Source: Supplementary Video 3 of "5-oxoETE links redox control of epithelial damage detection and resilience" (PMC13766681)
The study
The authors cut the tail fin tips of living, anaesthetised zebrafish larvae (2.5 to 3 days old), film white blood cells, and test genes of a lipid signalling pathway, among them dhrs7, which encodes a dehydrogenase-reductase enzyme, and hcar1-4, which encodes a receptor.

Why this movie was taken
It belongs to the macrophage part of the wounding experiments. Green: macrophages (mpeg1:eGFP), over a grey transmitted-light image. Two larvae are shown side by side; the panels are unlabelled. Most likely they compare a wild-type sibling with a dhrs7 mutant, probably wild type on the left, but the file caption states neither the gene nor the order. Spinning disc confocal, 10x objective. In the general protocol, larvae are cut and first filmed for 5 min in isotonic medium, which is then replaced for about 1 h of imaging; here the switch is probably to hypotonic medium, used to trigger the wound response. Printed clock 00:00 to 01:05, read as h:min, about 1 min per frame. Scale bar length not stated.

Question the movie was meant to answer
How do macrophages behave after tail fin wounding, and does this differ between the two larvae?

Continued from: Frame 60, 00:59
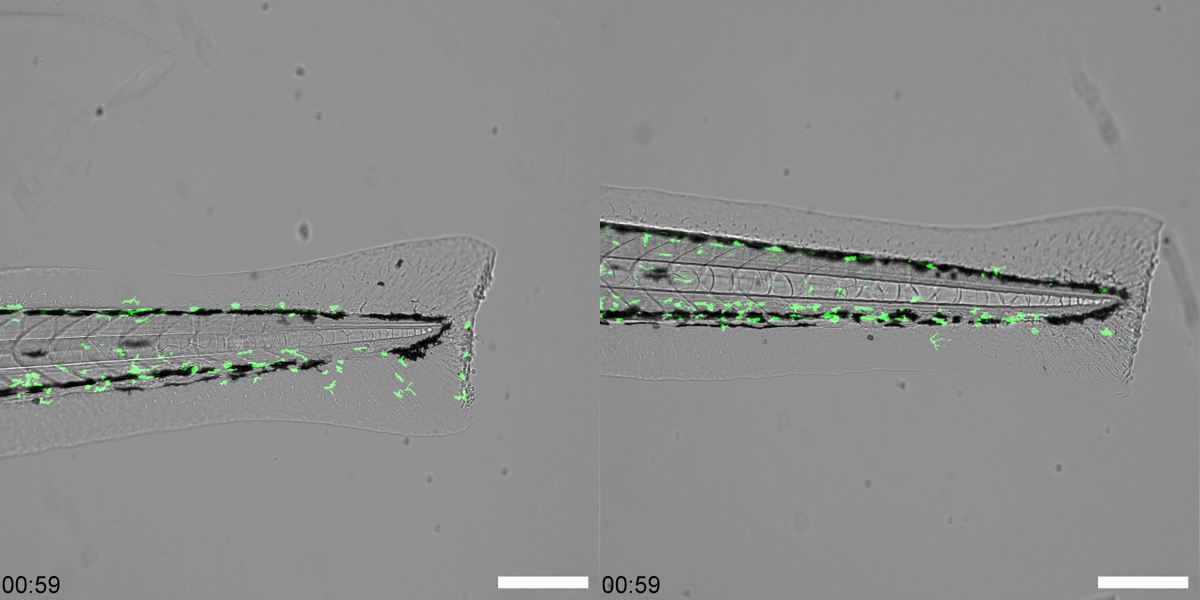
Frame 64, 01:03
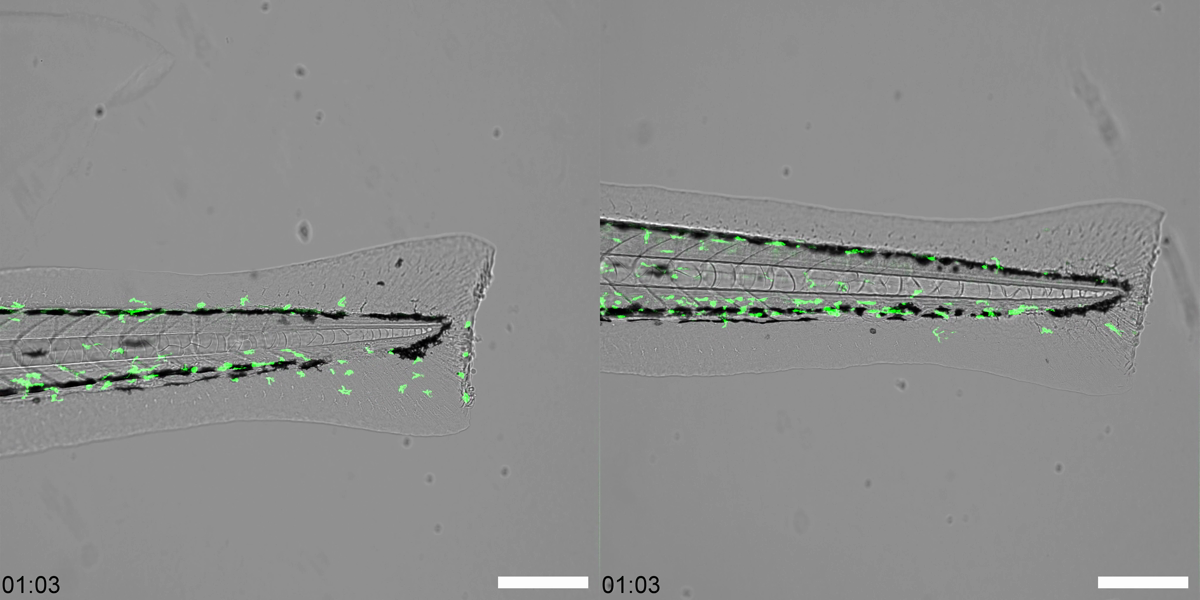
The left larva's macrophage response has become a steady supply line, with cells held at the cut while others crawl in behind. The clusters along the margin and at its ventral corner stay put. The two spread cells that had drawn close separate again, one crawling toward the ventral corner, so their contact was brief and did not stop migration. Farther forward, more macrophages advance through the ventral fin, keeping the space behind the wound populated.

In the right larva, the macrophage that emerged beneath the rear ventral vessels moves tailward and away from them, clearly beyond tissue drift. The compact cell reshapes, elongates toward the cut and regains a little ground, so its stall was probably a pause. The midway branched cell only drifts with the fin, and the dorsal cell reshapes without further advance.

After about an hour, several macrophages occupy the left wound and none the right. Right-hand cells can crawl toward it, so weaker or later recruitment fits better than immobility, but starting positions and genotype remain confounders.

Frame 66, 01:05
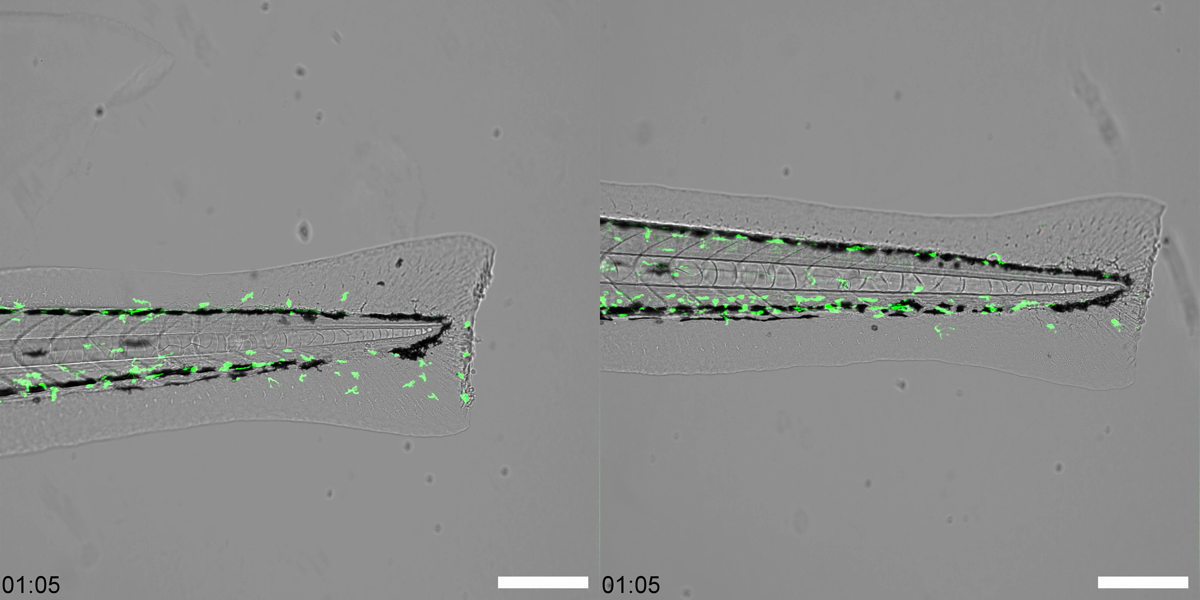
Two minutes bring no new arrivals at either wound, so this end point extends the pattern already described. In the left larva, macrophages along the cut and at its ventral corner hold their places, while those behind keep changing shape. Some make small advances, but not all head for the margin, which suggests that guidance biases their crawling without dictating every step.

In the right larva, the compact cell withdraws its elongated shape and rounds up short of the cut, without net gain against the notochord tip. Its recent stretch was therefore probably one cycle of protrusion and retraction rather than a resumed run. The macrophage below the rear ventral vessels also becomes more compact, and the midway branched cell drifts with the tail.

The movie thus shows gradual recruitment and retention in the left fish, and sparse, interrupted migration in the right. Weaker lipid-dependent guidance could explain this if the right fish is the dhrs7 mutant, but wound shape, starting positions and a single unlabelled pair leave that unproven.

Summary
Wounding engages two systems here: the fin epithelium, which contracts within minutes, and macrophages, which crawl in over tens of minutes. Until about 00:05 macrophages probe locally. By 00:07, probably just after a switch to hypotonic medium, both wound margins shorten, the right contracting sharply to its shortest at about 00:11 and the left to a shallower minimum by about 00:15. Both then re-spread and are back to about their starting length by 00:51. Water entry could swell cells and release lipid attractants, as known from other zebrafish work (PMC12916771), but the movie shows no such signal.

In the left larva, the macrophage nearest the cut starts crawling at about 00:13 and reaches the margin by about 00:23. A dorsal cell and one from beneath the pigment follow, so three line the margin by 00:42, and two ventral fin cells reach its ventral part by about 00:55. Arrivals stay, while cells from the rear ventral vessels spread into the fin behind them. In the right larva, macrophages change shape and occasionally crawl. The compact cell near the notochord tip advances from about 00:27 to 00:51, then largely stalls short of the cut. No clear arrivals are seen there by 01:05.

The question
The movie answers it partly. Macrophage behaviour is clear: local probing, delayed crawling, then retention at the wound. The two larvae also differ. The frames at 00:24, 00:42, 00:59 and 01:05 show the left wound gaining five macrophages and the right gaining none, although the right compact cell can crawl. The deficit therefore looks like fewer or later responders rather than immobility.

The cause remains open. If the right fish is the dhrs7 mutant, weaker guidance would fit; the study's labelled neutrophil movie does place dhrs7 wild type left and mutant right. However, 00:00 shows more left cells near the cut and a right cut closer to the notochord tip, and the left responders are largely those that began nearby. Genotype and medium are unlabelled here, and each panel is one fish.

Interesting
1. Wound contraction reverses. The right edge loses about two fifths of its length by 00:11 and is lengthening again by 00:15; the left loses about a quarter and re-spreads from about 00:20. Tension may relax as osmotic balance returns, or a curled fin may flatten. Confidence is high for the reversal, low for its cause; image membranes and myosin in three dimensions, with or without myosin inhibition.

2. Left macrophages disperse widely, some into the dorsal fin away from the direct route (00:51, 01:05). The wound may raise general motility separately from steering. I am moderately sure of the dispersal, but not of its cause; track speed and direction against distance in cut and uncut siblings given the same medium change.

3. Left arrivals stay, two of them bunched at the ventral part of the margin. A local attractant, debris or adhesion could hold them, or they may simply have started nearby. Confidence is high for staying, low for a preferred site; photoconvert single macrophages, label debris, and vary the cut angle.

